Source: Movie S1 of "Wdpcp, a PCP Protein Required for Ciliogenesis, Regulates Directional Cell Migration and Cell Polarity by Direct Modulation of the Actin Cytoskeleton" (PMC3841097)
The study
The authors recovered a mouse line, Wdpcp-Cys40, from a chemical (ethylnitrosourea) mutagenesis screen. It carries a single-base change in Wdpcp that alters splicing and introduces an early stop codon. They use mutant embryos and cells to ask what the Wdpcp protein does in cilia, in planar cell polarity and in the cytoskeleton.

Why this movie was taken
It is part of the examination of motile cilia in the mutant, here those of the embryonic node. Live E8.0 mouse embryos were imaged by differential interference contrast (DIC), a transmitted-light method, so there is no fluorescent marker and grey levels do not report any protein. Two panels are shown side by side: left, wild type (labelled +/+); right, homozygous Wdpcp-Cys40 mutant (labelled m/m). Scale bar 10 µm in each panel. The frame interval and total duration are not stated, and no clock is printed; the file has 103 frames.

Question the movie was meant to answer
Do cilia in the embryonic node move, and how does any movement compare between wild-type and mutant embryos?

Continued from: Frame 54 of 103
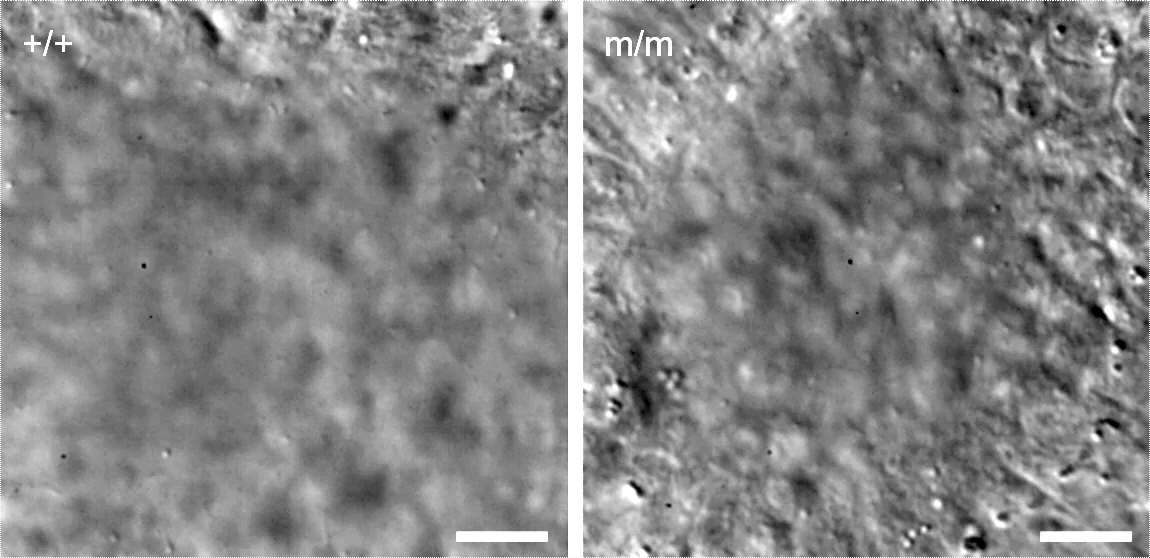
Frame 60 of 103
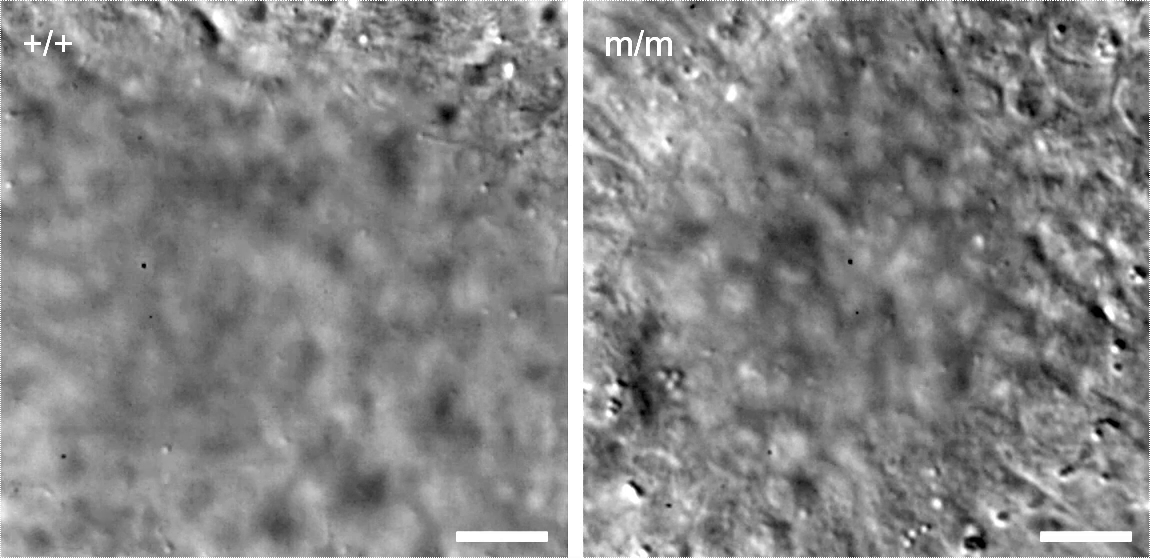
Wild-type cilia beside the granular margin swing back into a flat pose. Nothing continuous is visible there until a short segment appears two frames before the end; one frame later it is a nearly level line, which keeps almost the same pose into the last frame. The line spans roughly 5-7 µm, long for one node cilium, so it may join two neighbours. It comes about 20 frames after the similar line seen earlier, with only a shorter level streak between, so the site passes through this pose about every ten frames and most fully at every second pass. One cilium wobbling from turn to turn, or two neighbours of longer period, could do this.

Deeper in the pit, short flecks appear and change late. The speck ends about 0.5 µm from where it began after travelling about 1.9 µm, another loop.

In the mutant, the cilium near the pit's lower edge goes on from leaning to a small fleck and then emerges opposite, and a second lengthens as it swings down. The central fleck varies mainly in contrast. Both genotypes therefore show rotating cilia, and the coarser mutant texture mainly hides them.

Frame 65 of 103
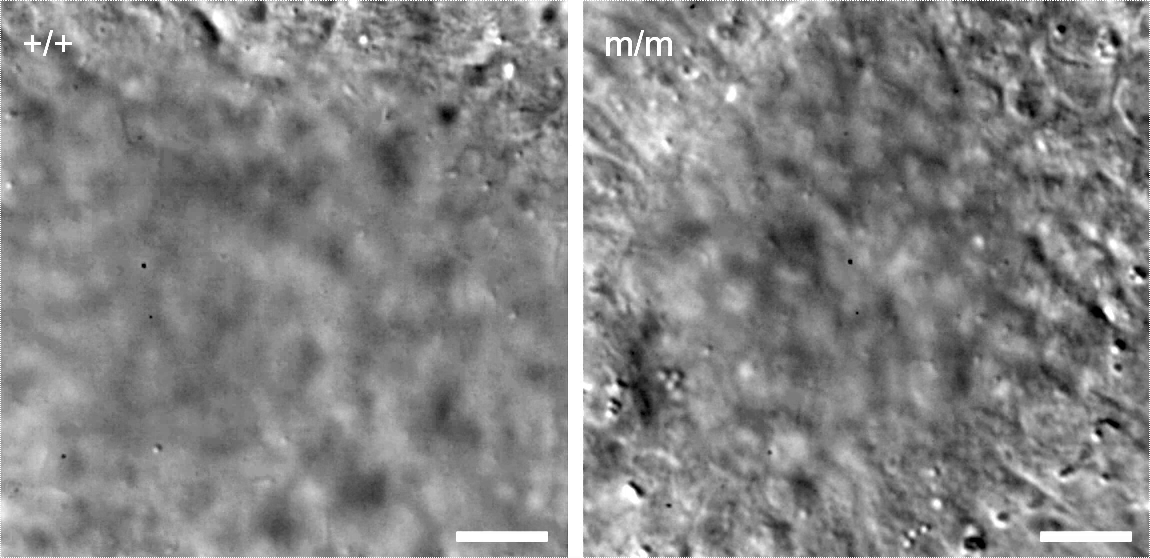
Wild-type node cilia leave the flat pose quickly: the long line beside the granular margin breaks down to a short curved remnant, then to scattered flecks. Loss of the whole span at once does not show whether it was one cilium or two. By the last two frames, a short, nearly level segment and a slanted fleck have appeared at other sites nearby, while a thin, slanted filament about 3 µm long is distinct across the pit. It lengthens from a compact spot at its base, as a cilium does when it leans into the focal plane. Cilia therefore pass through focus at different moments across the pit as well as beside this margin.

The wild-type speck moves about 0.9 µm net over a longer, curving path and now lies about 3 µm from its first position. Its loops are superimposed on a slow drift, which net ciliary flow or bulk movement could cause.

In the mutant, the cilium near the pit's lower edge swings from its far-side pose up to level, and another draws in from a level segment to a dot. Both keep their bases fixed, as rotating cilia should.

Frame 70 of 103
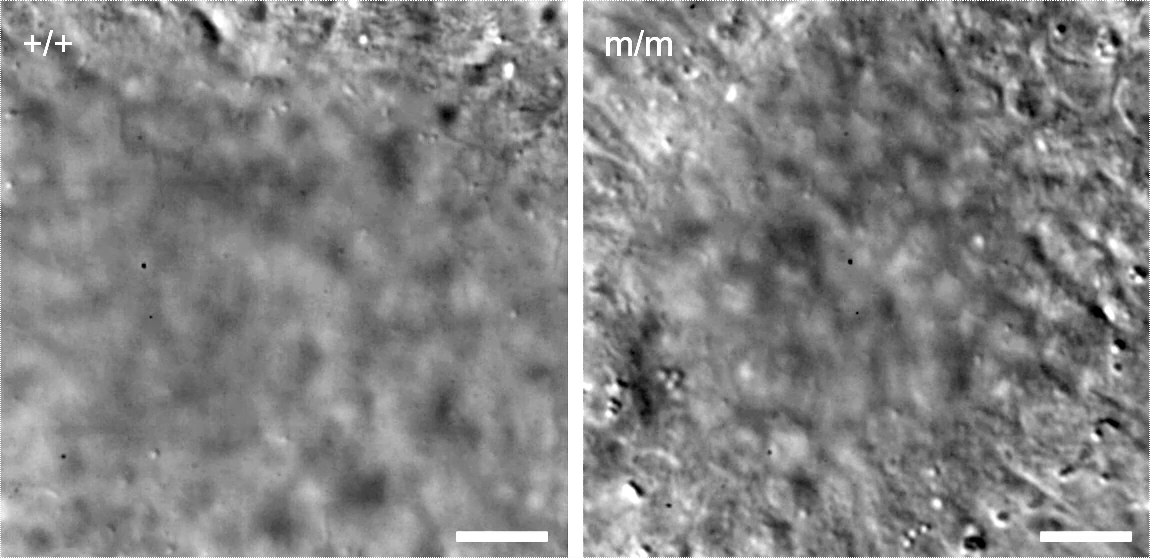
Wild-type node cilia beside the granular margin return to a flat pose about ten frames after the last one, consistent with repeated sweeps through the focal plane. A short, nearly level segment appears two frames before the end and a thin line about 5 µm long, with bright flecks at one end, follows and tilts slightly. Nearby, a short fleck lengthens into a slightly bent segment and then shortens.

Across the pit, the slanted filament stays visible throughout and becomes more upright and bent. It held the same run of poses around frames 33-41, about 30 frames earlier, so it is a cilium with a slower cycle than its neighbours and not a cell boundary.

The wild-type speck ends about 0.8 µm away after travelling about 1.9 µm, another loop.

Mutant cilia keep turning. One rises from a dot to upright and begins to lean, about 26 frames after its last such movement, and another opens from a dot through a slanted segment to level within three frames. Rotation is thus shared by both genotypes, and any difference must be sought in rate, length or orientation.

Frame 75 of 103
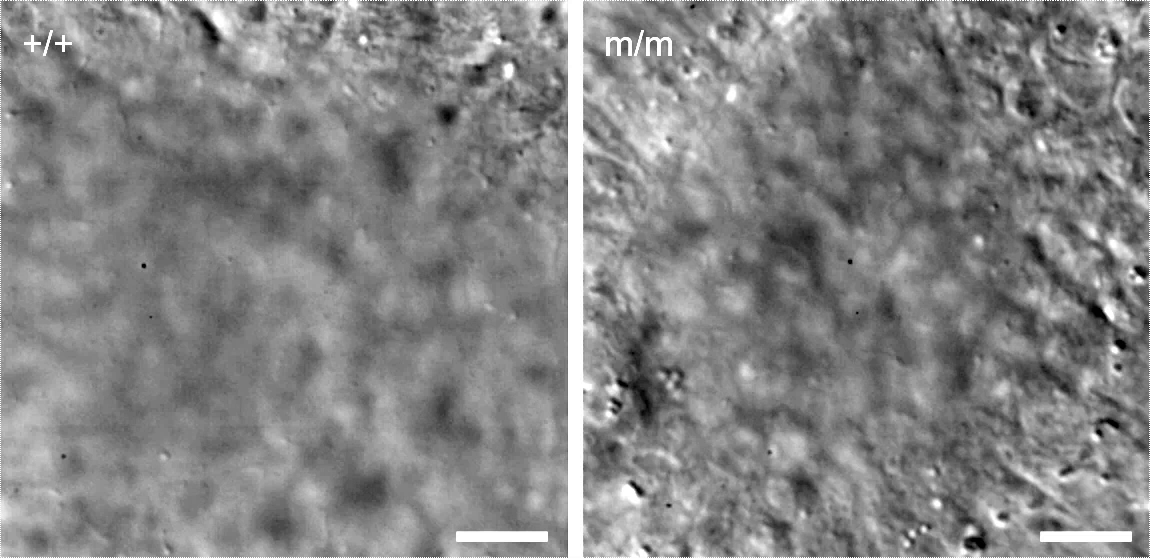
Wild-type node cilia beside the granular margin leave their flat pose again. The long line persists for about one frame, then breaks into short flecks near its former ends, as expected of anchored cilia swinging through focus. Deeper in the pit, another cilium appears mid-interval as a curved streak about 2-3 µm long, then straightens and shortens over the next two frames. That gradual change suits one bending cilium better than unrelated flecks.

Across the pit, the upright, bent filament stays visible for most of the interval and is shortening toward its base by the end. Its loss while the surrounding texture stays fixed fits the slow cilium already inferred, now tilting out of the focal plane.

The speck moves about 1.2 µm, back toward its starting side, so its drift is not steady.

In the mutant, the cilium near the pit's lower edge comes upright for the fourth time and leans over, keeping its turn of about 22 frames. Another falls from slanted to level and fades, and a curved filament about 3 µm long darkens as it swings. Mutant beating is regular as well as widespread.

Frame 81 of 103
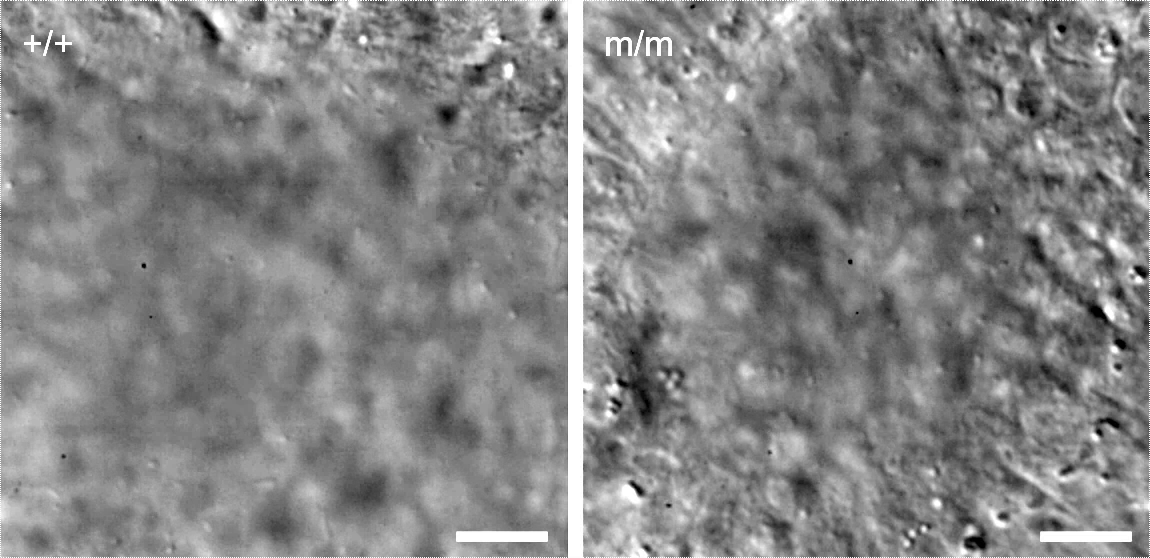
Wild-type node cilia beside the granular margin swing back into their flat pose. A curved segment there shortens and is lost early in the interval. A short, level piece then appears two frames before the end and extends into a thin line about 5 µm long that holds into the last frame. Level poses at this site have now come about ten frames apart since early in the movie, with the fullest lines near frames 21, 40, 60 and 80. A cilium turning once per ten frames, or two neighbours turning once per twenty and alternating, would each give this spacing. Without a frame interval it gives no rate in hertz.

Farther from the margin, a thin, slanted segment shows for about one frame. A fleck near it fades while a bright point beside it stays put. The speck moves about 1.6 µm and loses contrast, probably changing depth.

Mutant cilia return on comparable rhythms. The one near the pit's lower edge shrinks to a spot and reappears on its far side as in earlier turns, a second sweeps as a curved filament through an arc, and a third lengthens to about 3 µm in a slanted pose.

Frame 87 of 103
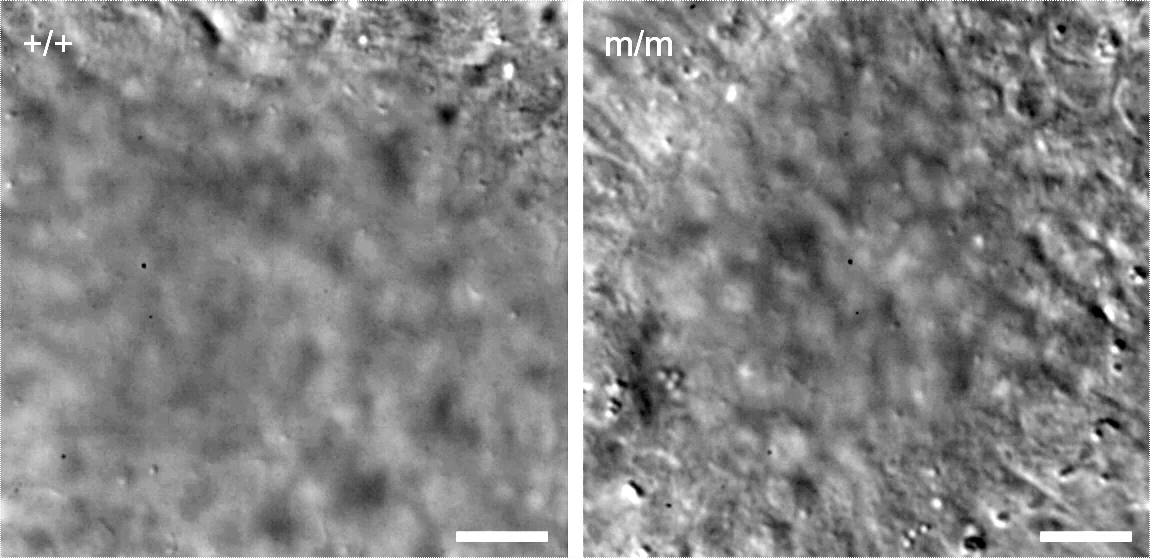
Wild-type node cilia beside the granular margin swing out of their flat pose again. The thin line tilts over, thickens to a short streak and is followed by a short upright filament by the end, the same order of poses seen after the flat pose near frames 21-28. A repeat this close over about 60 frames suits cilia pivoting about their basal bodies in a regular cycle. A separate fleck just inside the margin also turns while staying close to one site.

Across the pit, the slow cilium shows only as a short segment that leans away from its base and then stands nearly upright, so it too is still moving.

The speck circles a little over a path of about 2.6 µm and ends less than 1 µm from where it began this interval.

In the mutant, the cilium near the pit's lower edge swings from its far-side pose to level and fades. A curved one turns from leaning to upright about its base, and a third tips from upright to level and hooks round. Mutant cilia therefore rotate in the same displayed sense as wild-type ones wherever a sweep can be followed.

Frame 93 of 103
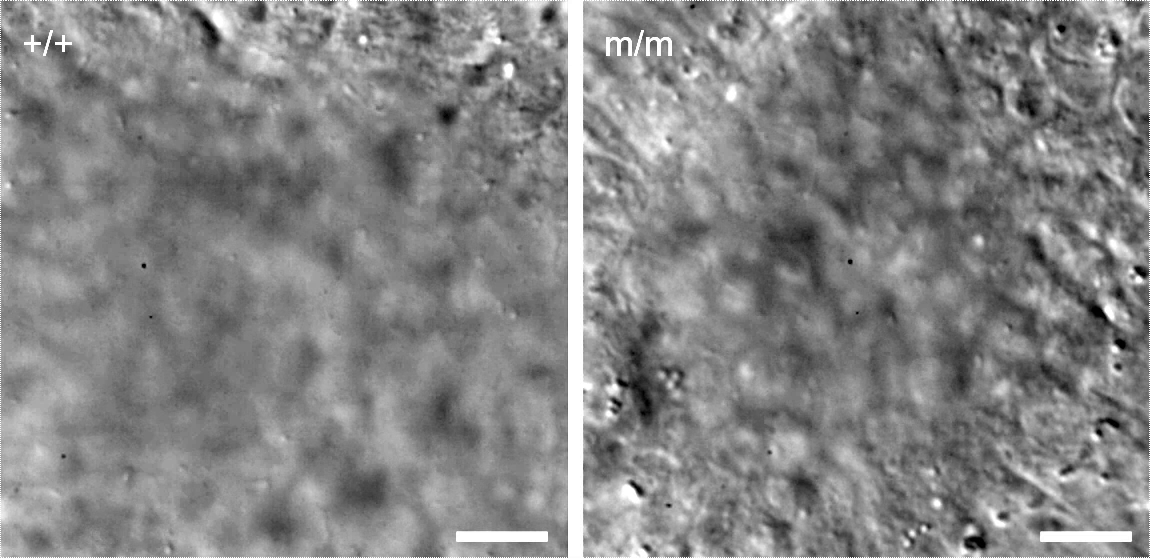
Wild-type node cilia keep swinging through focus, and the roughly ten-frame rhythm continues in a weaker form. Early on, a curved segment about 3 µm long shows beside the granular margin for about two frames and fades. A level segment about 3 µm long then forms near frames 90-91 where the long line was due, and is lost by the next frame or two. It matches the shorter level poses seen between the full lines, so the site still comes round on time with a varying pose or depth. Deeper in the pit, a nearly level streak about 2 µm long becomes distinct mid-interval, and by the next frame only a small fleck remains.

Across the pit, the slow cilium draws in to a compact spot and then leans out again as it did near frame 61. One dark fleck beside the margin stays nearly unchanged, so it may be a particle or an immotile cilium. The speck fades and can no longer be followed.

In the mutant, two cilia come upright on their own schedules, about 20 and 26 frames after their last passes, and a bright dot opens into a tilted segment. Mutant rotation persists.

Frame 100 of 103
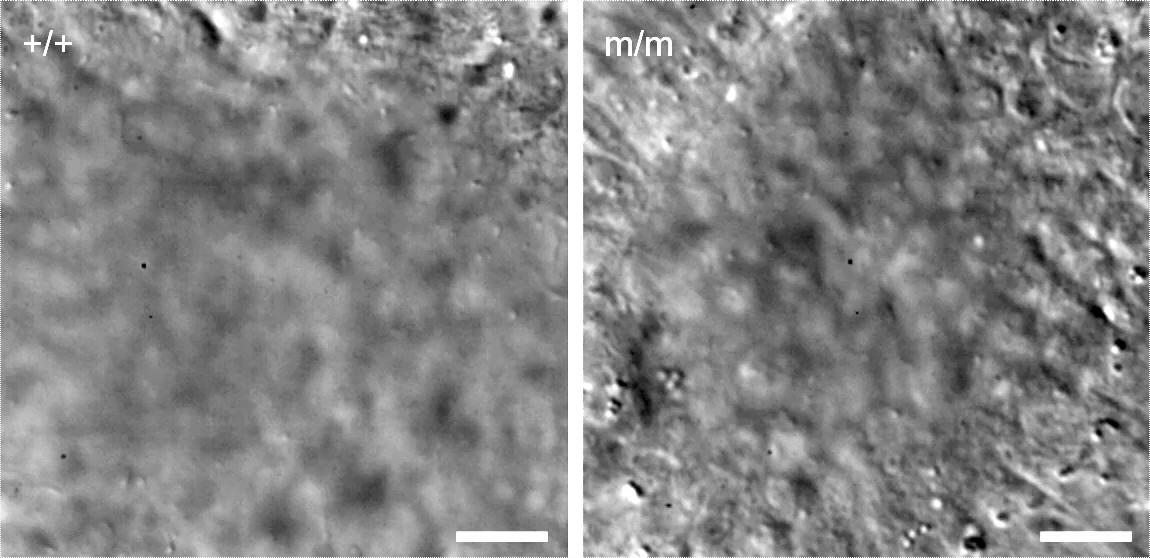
Wild-type node cilia are still bending through focus near the end of the movie, one after another. Just inside the granular margin, an upright fleck about 1.5-2 µm long holds its place for two or three frames and is lost by the last one. As it weakens, a bent streak roughly 3 µm long emerges next to it. A short level segment forms at the site of the earlier long line around frames 98-100, close to its expected return, though it is fainter than the full lines.

Across the pit, the thin, upright, bent filament is back and changes only slowly. It stood like this near frames 65-73 and 33-43, so it returns about every 30 frames, as a slowly cycling cilium would and a cell edge would not.

In the mutant, one cilium falls from upright through slanted to level once more, and the one near the pit's lower edge goes from leaning to a small fleck. Many others across the pit change at the same time while tissue outside it stays still. A few, such as the central one, barely move, so slow or immotile cilia exist among the beating ones.

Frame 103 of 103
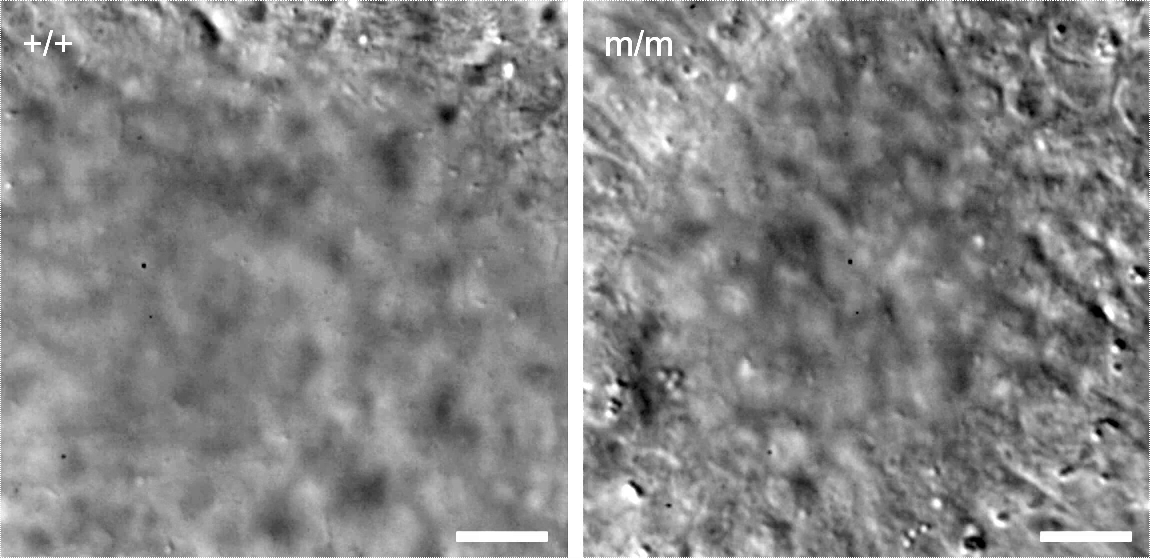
Node cilia are still moving in both embryos in the movie's last frames. In the wild type, the bent streak near the granular margin shrinks to a short slanted fleck, and a second fleck appears nearby while a curved segment farther along is gradually lost. The cell texture stays fixed, so this again suits anchored cilia swinging through focus under their own dyneins. Across the pit, the slow upright filament thins but is still faintly visible.

In the mutant, the cilium near the pit's lower edge lengthens on the far side of its base, just as it did one turn earlier, and flecks and short filaments change over the whole pit. From first frames to last, then, mutant node cells carry many motile cilia that rotate about fixed bases. Loss of normal Wdpcp in this line has not prevented assembly of these cilia or abolished their dynein-driven movement. A reduced number, a shorter length, a slower beat or a wrong tilt could still be present, and would need counts with a ciliary marker and a known frame rate. Without a tracer over the mutant pit, the movie cannot say whether their beating drives normal leftward flow.

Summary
Mouse node floor cells each typically carry one cilium, and dynein-driven rotation of these posteriorly tilted cilia is known from other work to drive the leftward flow that biases Nodal signalling. In both embryos, anchored cilia moved throughout the movie over still cell texture, each at its own point in its cycle. In the wild type, they were clearest near the pit margin, where a nearly level line formed about every ten frames, most fully near frames 21, 40, 60 and 80. A slower cilium across the pit repeated its poses about every 30 frames.

In the mutant, dozens of sites spread over the pit changed in every interval, while tissue outside the pit hardly did. One mutant cilium came upright near frames 5, 28, 50, 72 and 93, leaning over in the same order each time. A few, such as the slanted central one, moved slowly or paused. Where sweeps could be followed, both genotypes mostly turned in the same displayed sense; the viewing side is not stated, so this cannot be matched to the clockwise rotation known from ventral views [PMC3866868].

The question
Answered for presence of movement. Node cilia move in the wild type and in the Wdpcp-Cys40 mutant, and in both they rotate about fixed bases. The movie gives no support for absent or immotile node cilia in the mutant as a rule. This agrees with the study's other movie of mutant tracheal cilia, which also beat. The mutant pit shows more moving sites than the wild-type one, but much of the wild-type floor lies out of focus, so the numbers cannot be compared. Tilt, length, beat rate in hertz and the flow produced are not established, and one embryo per genotype is shown.

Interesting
1. Mutant cilia seem to turn more slowly per frame. Sites with a clear repeat had a median period of about 21 frames in the mutant (55 sites, mostly 16-25) and about 13 in the wild type (30 sites, mostly 10-21). Slower dynein-driven beating is one reading; a different frame interval, temperature or embryo stage, or the small set of wild-type cilia in focus, could explain it too. Confidence is moderate for the difference in frames, low for a difference in rate. Recording several embryos per genotype at a known frame rate and temperature would decide.

2. A dark wild-type speck loops about once every 14-16 frames, reversing direction between frames 5, 11, 16, 23 and 26. It drifts slowly to lie nearly 4 µm from its start by frame 87. The loop time is within the range of the wild-type cilia, so a nearby cilium probably stirs it; tethering is an alternative. Confidence is moderate for the looping, low for the cause. Tracking many fluorescent beads in oriented embryos of both genotypes, with dynein-mutant controls, would test flow.

3. The mutant's central cilium turns only slowly: it rises from nearly level to upright around frames 32-37, holds to about 51, then softens. It could be a poorly motile cilium of the pit or a misplaced crown-type cilium, most of which are immotile in normal embryos [PMC3866868]. Confidence is low. Acetylated tubulin or ARL13B staining after live imaging, with basal body position, would show whether such cilia are more common or badly placed without Wdpcp.

